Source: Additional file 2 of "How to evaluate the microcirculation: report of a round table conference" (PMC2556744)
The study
A consensus report on how to record and score videos of small blood vessels in critically ill patients, mainly under the tongue, using hand-held orthogonal polarization spectral (OPS) or sidestream dark field (SDF) imaging.

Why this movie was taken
It is one of four example clips scored by the proposed method; this one is from a patient with severe sepsis. Single greyscale view, no added dye. Green light is absorbed by haemoglobin, so red blood cells look dark; vessel walls are not seen. Vessels under 20 µm are classed as small (mostly capillaries), larger ones as large (mostly venules). Flow is scored by eye, per vessel and in four quadrants, as absent, intermittent, sluggish or normal. The site (probably sublingual) and device are not stated for this clip. At this PAL frame size the paper gives a field of about 1.54 × 1.15 mm for OPS or 0.98 × 0.73 mm for SDF. No clock or scale bar is visible; the paper recommends 20 s clips.

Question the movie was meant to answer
What kind of flow is seen in the small and large vessels, and is it alike across the four quadrants?

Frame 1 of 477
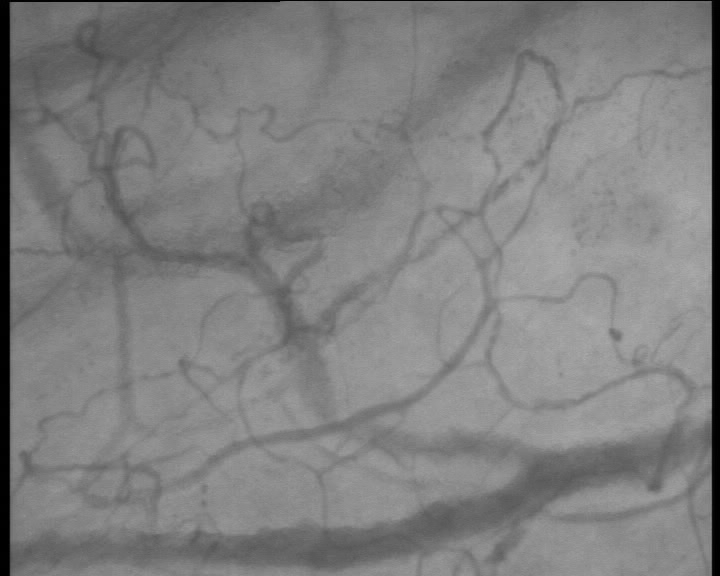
The microvessels in this mucosal bed, probably under the tongue, are filled with red cells to unequal degrees, the setting in which septic flow will be judged. Haemoglobin supplies the contrast, so each dark line is a red-cell column, and a capillary without red cells would be invisible. Normally arterioles feed capillaries one or two cells wide, where oxygen leaves the red cells, and these drain into converging venules.

Here thin, winding capillaries and small loops join wider vessels. The long curved vessel, about 15 to 25 µm wide, could be a feeding arteriole or a collecting venule; only the direction of flow can tell. A broad vessel, roughly 50 to 80 µm across depending on the device, takes in a side branch and is almost certainly a large venule. Blurred bands are probably vessels lying deeper. Many small vessels hold unbroken columns, but one limb of the tall loop is broken into clumps and a short vessel near the large venule shows as a row of dots, so red cells there are separated by plasma gaps.

In other studies of sepsis, stiffened red cells, adherent leukocytes, microthrombi and failing arteriolar control stop some capillaries while neighbours keep flowing. A filled vessel may be flowing or stagnant, and one frame cannot tell which. The following frames test whether columns move, and whether small and large vessels agree across quadrants.

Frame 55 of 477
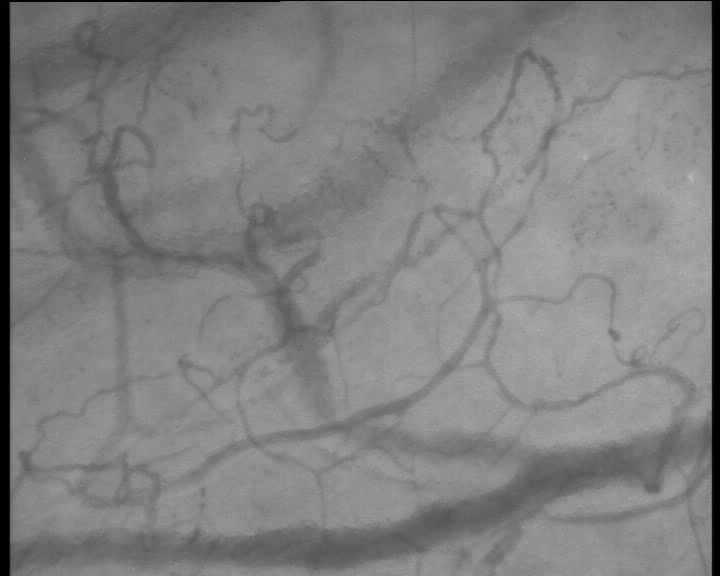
Most of this bed is perfused, and its flow comes in pulses. Red-cell columns across the network turn smooth together, when fast cells smear, then beaded, when slower cells stand apart, about every 0.54 s (at PAL speed). That is near 110 per minute, so it is very probably the heartbeat reaching the capillaries.

Cells run down the tall loop's clumpy return limb and through its connection into the branching vessel at about 0.6 to 0.9 mm/s, depending on the device. The capillary that crosses the long curved vessel also flows into the branching vessel, which is therefore a collecting venule. The uneven trains are thus moving cells with plasma between them, as unequal splitting at branch points would produce.

Along the tributary that bends round to the large venule, bright bodies free of haemoglobin creep along the edge of the column at roughly 20 to 70 µm/s. Plasma gaps would be swept along with the stream, so these are probably leukocytes rolling on the venule wall; in other patients, bright defects moving slower than the stream are scored as rolling leukocytes (PMC6164176).

The dotted vessel differs: its two clumps advance only about 2 to 3 µm/s toward the large venule, which is near-stalled flow.

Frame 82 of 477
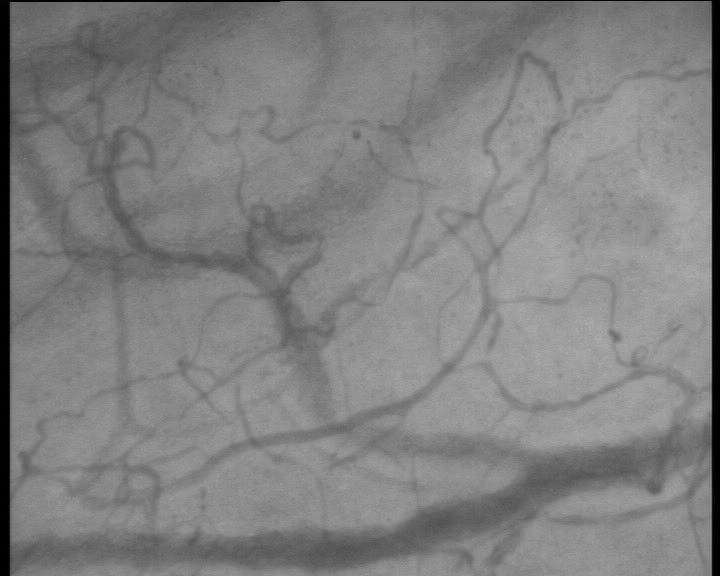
Plasma gaps and leukocytes are passing through flowing vessels, so a brief break in a red-cell column is not an arrest. In the capillary that crosses the long curved vessel, the column ran unbroken for most of this interval. Then a gap swept up toward the branching venule at about 2 mm/s (at PAL speed), emptying the upper arch as it passed. That happened at the end of a heartbeat, when the columns are most beaded.

At the same time a bright gap entered the tributary of the large venule and moved along it at about 1 mm/s. Ahead of it, other bright bodies still creep along the wall and are probably rolling leukocytes. Pale bodies near the wall of the large venule also move toward its wider end, so the large venule is flowing, although its core is too evenly filled to time.

Over the deep vessel, cells in the link moved toward the tall loop before the link emptied, while nearby fine capillaries filled. Opposite changes at once argue against a focus shift. The loop's return limb stayed pale, so its cell supply was low.

The dotted vessel's two clumps keep their spacing and creep on toward the large venule, so they are near-stalled rather than stopped.

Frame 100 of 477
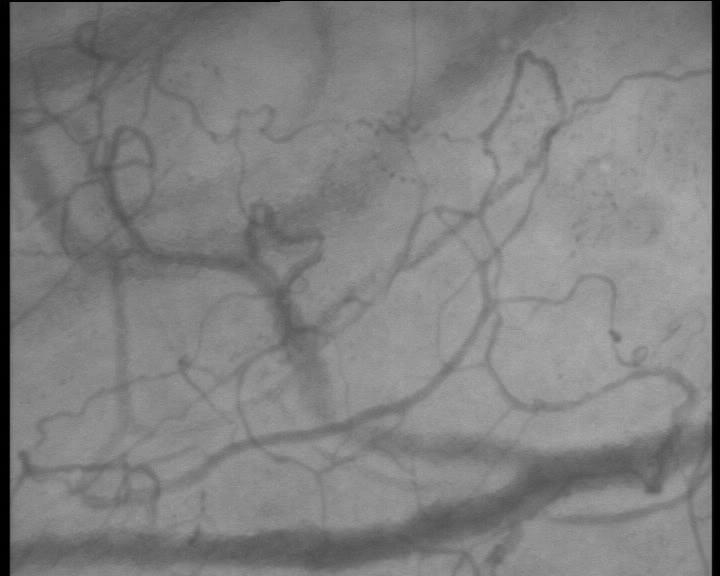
A leukocyte has probably just been caught on the wall of the tributary that drains to the large venule. The bright gap that entered it at about 1 mm/s slowed abruptly to 0.15 to 0.2 mm/s, while the red-cell column closed up behind it. A plasma gap would have kept the speed of the stream, so the endothelium seems to have captured this body; another, farther along, rolls at about 40 to 70 µm/s.

The crossing capillary regained its column within a fraction of a second (at PAL speed), so its gap was passing plasma. The tall loop and its return limb also became fuller as a cell-rich stretch of blood arrived.

Over the deep vessel, the link began to carry cells again, now from the loop's limb toward the fine capillaries at about 0.2 mm/s, a tenth of the speed in the crossing capillary. A fine capillary beyond it thinned to single cells that held nearly the same place for about half a second, so its flow had slowed sharply or paused.

The dotted vessel's clumps keep creeping toward the large venule, far slower than anything around them. Brisk, sluggish and near-stalled small vessels therefore lie side by side.

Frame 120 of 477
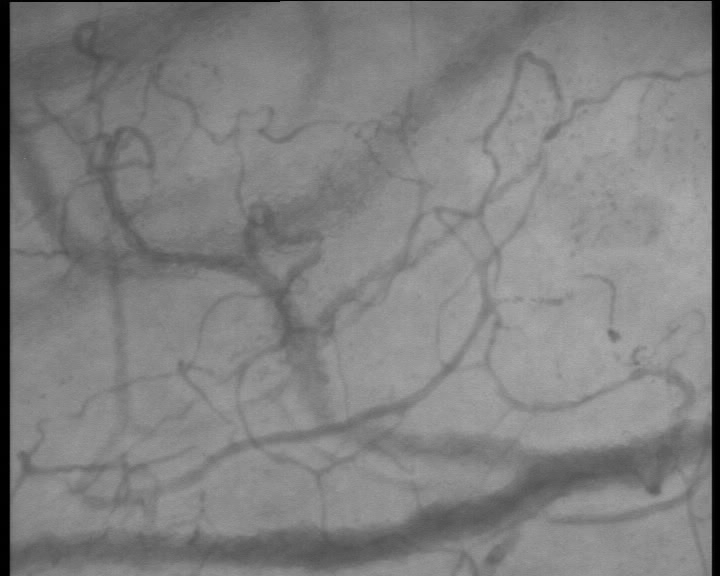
Flow in the link over the deep vessel has reversed. The train that had been leaving the loop's limb stopped, crept back toward the loop at about 35 to 55 µm/s, and then the link emptied, all within about 0.7 s (at PAL speed). Such a bridge joins two points at nearly equal pressure, so small pressure changes at either end probably decide which way its cells go. The fine capillary beyond it regained a thin train, so its pause was brief.

The tall loop's return limb and its connection to the branching venule lost cells again, although flow along this path continued. Supply to it therefore swings between cell-rich and cell-poor blood within about a second.

The winding capillary stayed continuous until the last few frames, then broke into short trains, with gaps also near its terminal coil. The network was nearing the slow end of a heartbeat, when gaps show best, so this break alone does not mean arrest.

In the tributary, a bright body keeps rolling along the wall at about 60 to 90 µm/s, probably a leukocyte. The dotted vessel's clumps move only a few micrometres per second toward the large venule.

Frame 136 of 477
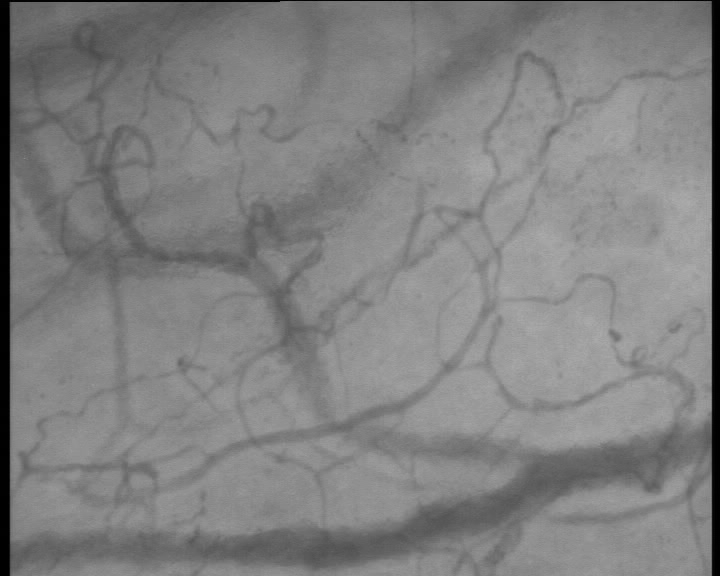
The winding capillary is perfused: its broken train rejoined within about a quarter of a second (at PAL speed) as plasma gaps passed along it toward the terminal coil, and the coil then refilled. The dense spot beside that coil stayed put while cells reformed around it, so it is probably a bend where the capillary turns in depth rather than a plug.

Columns across the network turned beaded at the start and again at the end of this interval, about 0.55 s apart, one heartbeat. Several of the brief gaps seen so far fit these slow phases; they do not need an obstruction.

Over the deep vessel, the fine capillary thinned again, so its recovery was short-lived. In the link, a short train stood almost still for about 0.4 s, as expected when the pressures at its two ends nearly balance. The tall loop's limbs and their connection stayed pale, so cell-poor blood was still crossing this path.

The bright body in the tributary kept rolling and is nearing the coil's end of the vessel. Leukocyte rolling is seen in uninfected people as well as in septic patients (PMC6164176), so it does not by itself show the cause. The dotted vessel's clumps still creep toward the large venule.

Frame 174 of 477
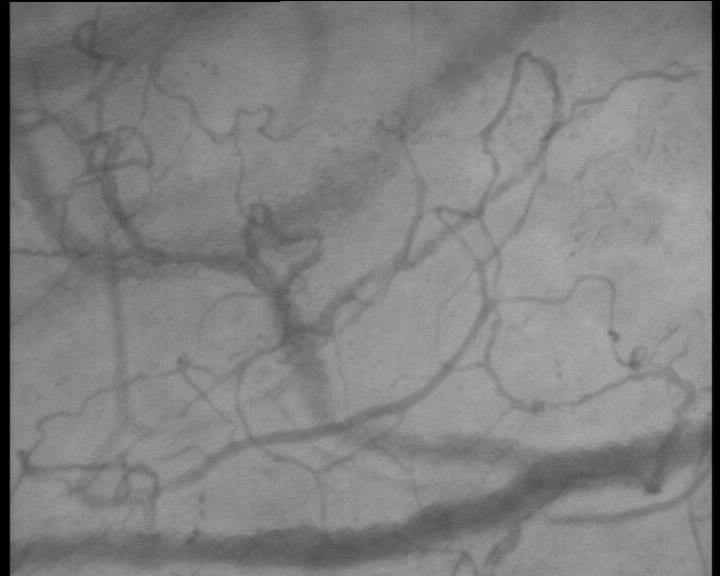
Red cells are shuttling in the link between the tall loop and the fine capillaries over the deep vessel. A continuous train moved toward the loop, halted, then went back the way it came, all within about 0.7 s (at PAL speed), leaving the link almost empty. Later trains crossed it from the loop toward the fine capillaries. This looks more like a bridge with nearly equal pressure at both ends than a branch that simply loses or gains its share of cells. When it empties or reverses, it would deliver little fresh oxygen.

Meanwhile the tall loop, its return limb and the connection to the branching venule became fuller, so most of this network received richer blood while the link oscillated.

Along the walls of the tributary and the branching venule, bright bodies creep at tens of micrometres per second or less, while red cells stream past. They are probably rolling leukocytes, and they do not stop flow in either vessel.

The dotted vessel's two clumps keep the same spacing and shift together toward the large venule by about 2 to 3 µm/s. This is very slow forward flow, not a lasting stop.

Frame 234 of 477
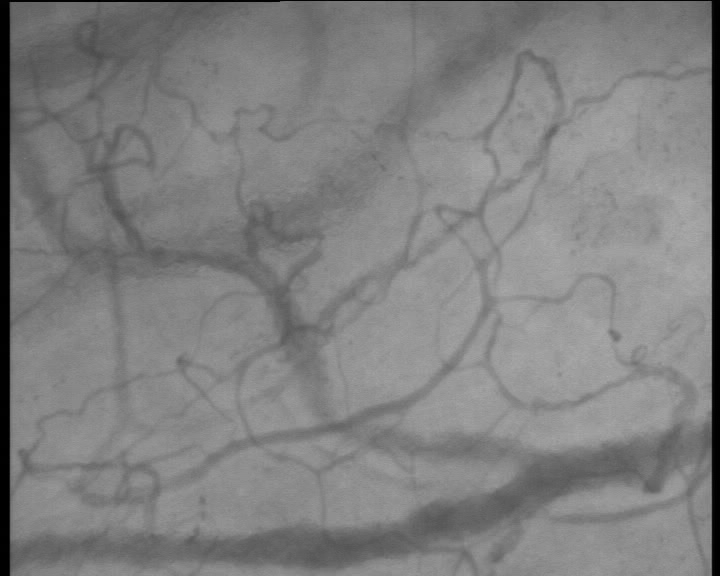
A leukocyte probably paused in the tall loop's return limb and was then released. A bright body sat just below the dense junction with the outward branch for about 1.5 s (at PAL speed) while red cells passed it; it then moved off down the limb at 0.1 to 0.2 mm/s. Soon two more bright bodies travelled slowly down the same limb. They never closed it, because cells kept reaching the connection to the branching venule.

The link over the deep vessel nearly stopped, then let a single cell cross from the loop toward the fine capillaries at about 0.2 mm/s. It stood almost empty for about 0.4 s before a train followed in the same direction, so its long cell-free spells are intermittent rather than lasting.

The branch running outward from the loop broke and rejoined in under a second, as expected of a passing plasma gap. Five slow phases spaced by one heartbeat crossed the whole network in this interval, so inflow remained regular.

The dotted vessel's two clumps barely moved, advancing under 1 µm/s with their spacing unchanged. This is the nearest to a full stop so far, while brisk vessels lie close by.

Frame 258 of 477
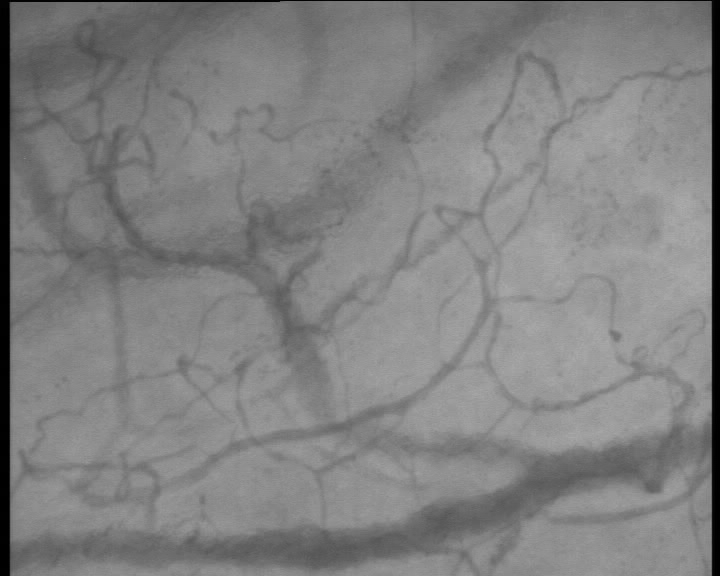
Red-cell supply has dropped along the whole path from the tall loop to the branching venule. Over about 1 s (at PAL speed) both limbs of the loop and then their connection paled, and the pale stretch moved downstream. Two ordinary heartbeats still crossed the network during this time, so flow did not fail; cell-poor blood was passing through. Uneven splitting of cells upstream would do this.

The link over the deep vessel reversed once more. Its train drifted back toward the loop for about half a second and then left the link nearly empty. The falling supply at the loop may have lowered the pressure at that end, but no pressure is measured here.

Elsewhere the upper arch of the crossing capillary lost cells again late, as earlier gaps in this vessel have done in passing. In the tributary, a bright body rolled along the wall at about 50 to 80 µm/s and reached the bend before the large venule, so leukocytes as well as red cells drain by this route.

The dotted vessel's two clumps hold the same spacing and hardly advance, still near-stalled. The large venule stays filled and flowing toward its wider end.

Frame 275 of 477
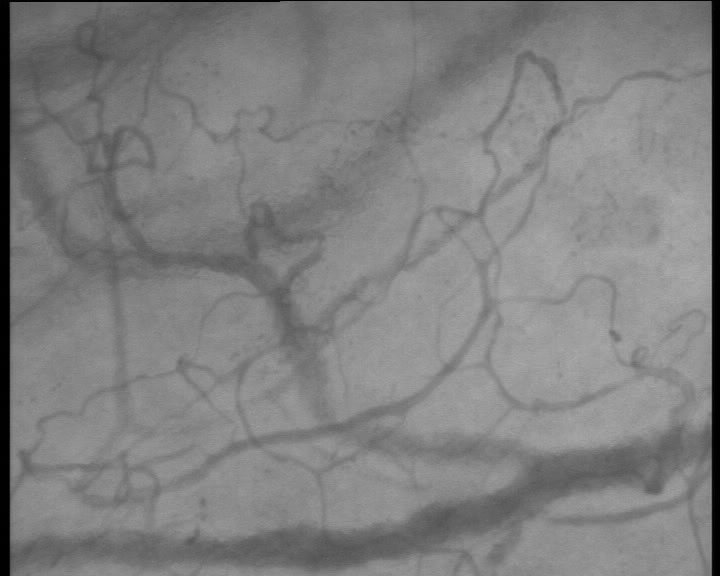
Red cells have returned to the path that had thinned, so that fall in supply was brief. Within about 0.7 s (at PAL speed) both limbs of the tall loop and the connection toward the branching venule became denser, and the outward branch changed from beads to a smoother column. The network passed through one ordinary slow phase in this time. The cell-rich blood arrived in the stream, as the cell-poor blood had before it.

Over the deep vessel, the link again carries spaced cells from the loop toward the fine capillaries, at about 0.2 to 0.4 mm/s. Its direction has changed with the filling of the loop, which fits a bridge ruled by the balance of pressure at its ends; independent fluctuations would look similar.

The capillary crossing the long curved vessel refilled its arch, confirming that it stays perfused despite repeated gaps. Another bright body has started to roll along the tributary's wall at tens of micrometres per second, probably one more leukocyte.

The dotted vessel holds its two clumps almost in place, so it remains near-stalled beside vessels that move a thousand times faster.

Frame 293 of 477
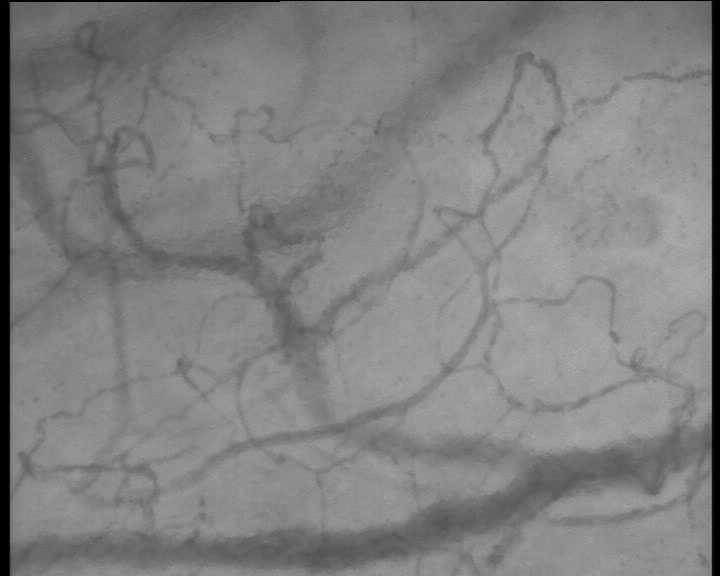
The next surge of blood has largely failed to arrive, so flow is slowing across the whole network. Columns normally turn smooth again about every 0.54 s (at PAL speed). This time only a weak quickening appeared when the next beat was due, and the columns then grew more beaded for nearly half a second. In the outward branch of the tall loop, cells fell from more than 1 mm/s to a few tenths of a millimetre per second or less. The tributary, the loop, the crossing capillary and the long curved vessel all slowed together. Because the drop is shared, its cause must lie upstream of this bed. A premature or very weak heartbeat is the likeliest one, though no ECG confirms it.

Slow cells smear less during each exposure, so clumps and plasma gaps stand out. The beading is therefore mainly slower flow, not fewer cells. The direction of flow can also be followed now: in the long curved vessel, cells run toward the junction where the winding capillary, the tributary and the way to the tall loop diverge. That vessel is therefore a supply vessel, probably an arteriole.

The dotted vessel keeps its two clumps, hardly affected by the pulse.

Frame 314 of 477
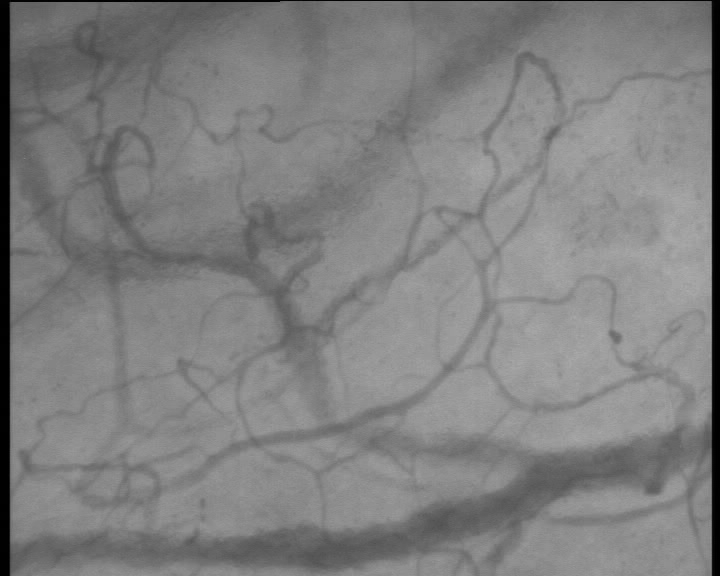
Blood surged back into the network after a pause of about twice the usual beat, so the shared slowing was brief. Beading peaked early, when cells in the outward branch of the tall loop crept at only about 0.1 mm/s and those in the feeding arteriole at 0.5 to 0.9 mm/s. Within about 0.1 s (at PAL speed) the columns turned smooth as cells sped up. The next slow phase came about 0.55 s later, the normal interval, so the heartbeat rhythm resumed. One weak or early beat followed by a longer filling time would give this pattern.

Directions were clearest while flow was slow. Cells ran along the feeding arteriole to the junction and dispersed into the winding capillary, the tributary and the path to the tall loop. The crossing and arching capillaries drained into the branching venule.

Over the deep vessel, the link's cells crawled away from the loop and then quickened with the rest, so this path also feels the pulse. Bright bodies kept rolling along the tributary's wall throughout.

The dotted vessel's cells stay discrete and near-stalled while neighbours smooth out, which argues against defocus. The dense bend of the winding capillary filled again as its column recovered.

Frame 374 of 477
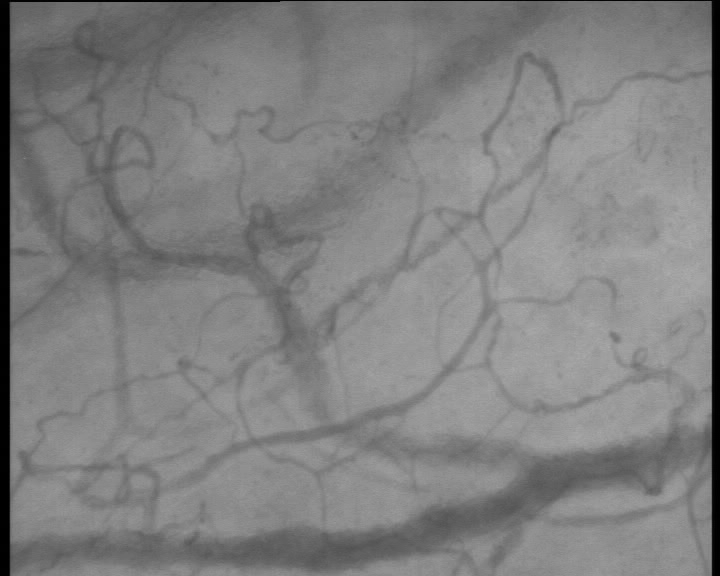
Regular pulses continue to drive the network. Four slow phases passed in this interval, each about 0.54 s after the last (at PAL speed), with columns turning beaded and then smooth each time. The repeated beading is therefore the ordinary heartbeat, not new episodes of failing inflow.

Over the deep vessel, the link again lost its direction. Its train, which had been leaving the loop, turned back toward it for about half a second, stood almost still for most of the next second, then moved off toward the fine capillaries. Fine capillaries beside it held only a few cells. Flow here is sluggish and reversing, although the loop and the outward branch keep pulsing.

Two more bright bodies entered the tributary and rolled along its wall, probably leukocytes. Late in the interval, the short piece that joins the loop's connection to the branching venule lost most of its cells, leaving a dense clump just upstream. The column behind it persisted, so this may be a passing plasma gap.

The dotted vessel's two clumps kept their spacing for most of the interval and moved a few micrometres closer to the large venule, then became more line-like.

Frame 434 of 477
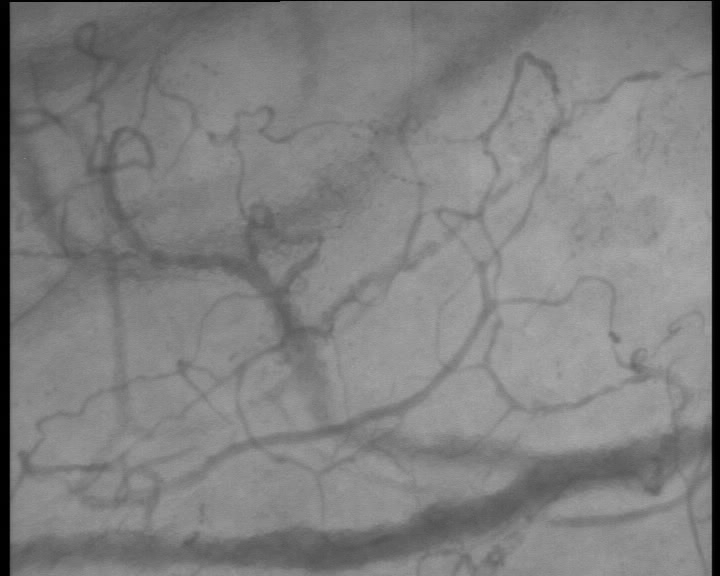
Leukocytes are probably lingering inside the tall loop's return limb. One bright body stood there for about 0.7 s (at PAL speed), then began to creep downstream, while a cell-poor stretch swept past it in about a quarter of a second. As that stretch passed, another bright body came to rest in the limb's lower part. The limb stayed open, because red cells kept moving past both. More bright bodies roll along the tributary, where several can now be followed at once.

The short piece joining the loop's connection to the branching venule is perfused: its red cells returned within 0.4 s, so the earlier gap was passing plasma. The connection and the return limb ended patchier, consistent with the cell-poor blood that crossed them.

The link over the deep vessel held its cells nearly still or rocking for over a second, then carried trains away from the loop. Five regular slow phases crossed the network meanwhile, so the rocking was not caused by a lost beat.

In the dotted vessel, the two clumps have merged into one streak. The following clump must have caught up with the leading one near the outlet, so the cells still move, but by only a few micrometres per second.

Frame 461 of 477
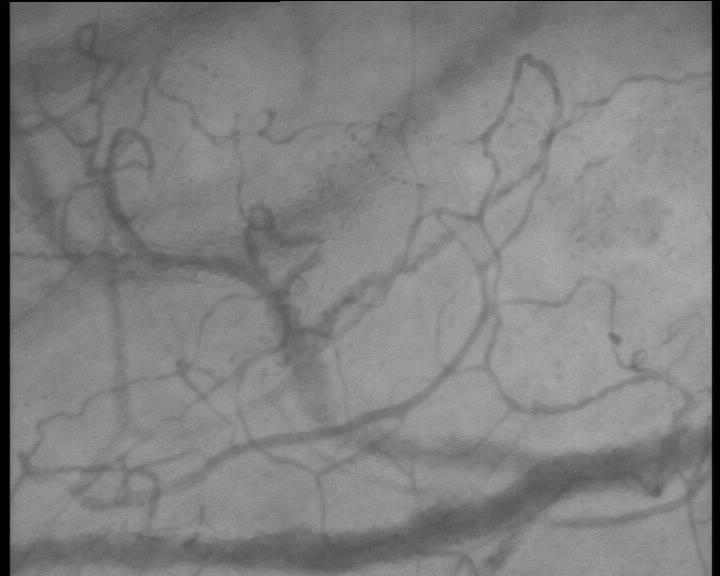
Red cells have filled the tall loop's path more evenly, although white cells probably still lie in it. In the lower return limb, a bright round body stayed in one place for almost 1 s (at PAL speed) while the column flowed past, and a second body crept down the limb at about 25 to 35 µm/s. The first fits an adherent leukocyte and the second a rolling one. Such cells narrow the lumen but have not closed it. The gap in the loop's outward branch closed, and the column downstream became smooth as a new beat began.

Over the deep vessel, the link carries a steady file of spaced cells away from the loop, but a single cell in the neighbouring fine capillary has not moved for about 1 s. It stays discrete while other columns smooth out, so defocus is unlikely; flow there is very slow or stopped.

Several bright bodies roll along the tributary toward the large venule at tens of micrometres per second. The winding capillary's coil lost and regained cells within about 0.2 s, while its dense bend persisted.

The dotted vessel holds one short streak and shows little travel, so it is near-stalled. Small-vessel perfusion thus differs sharply between neighbours.

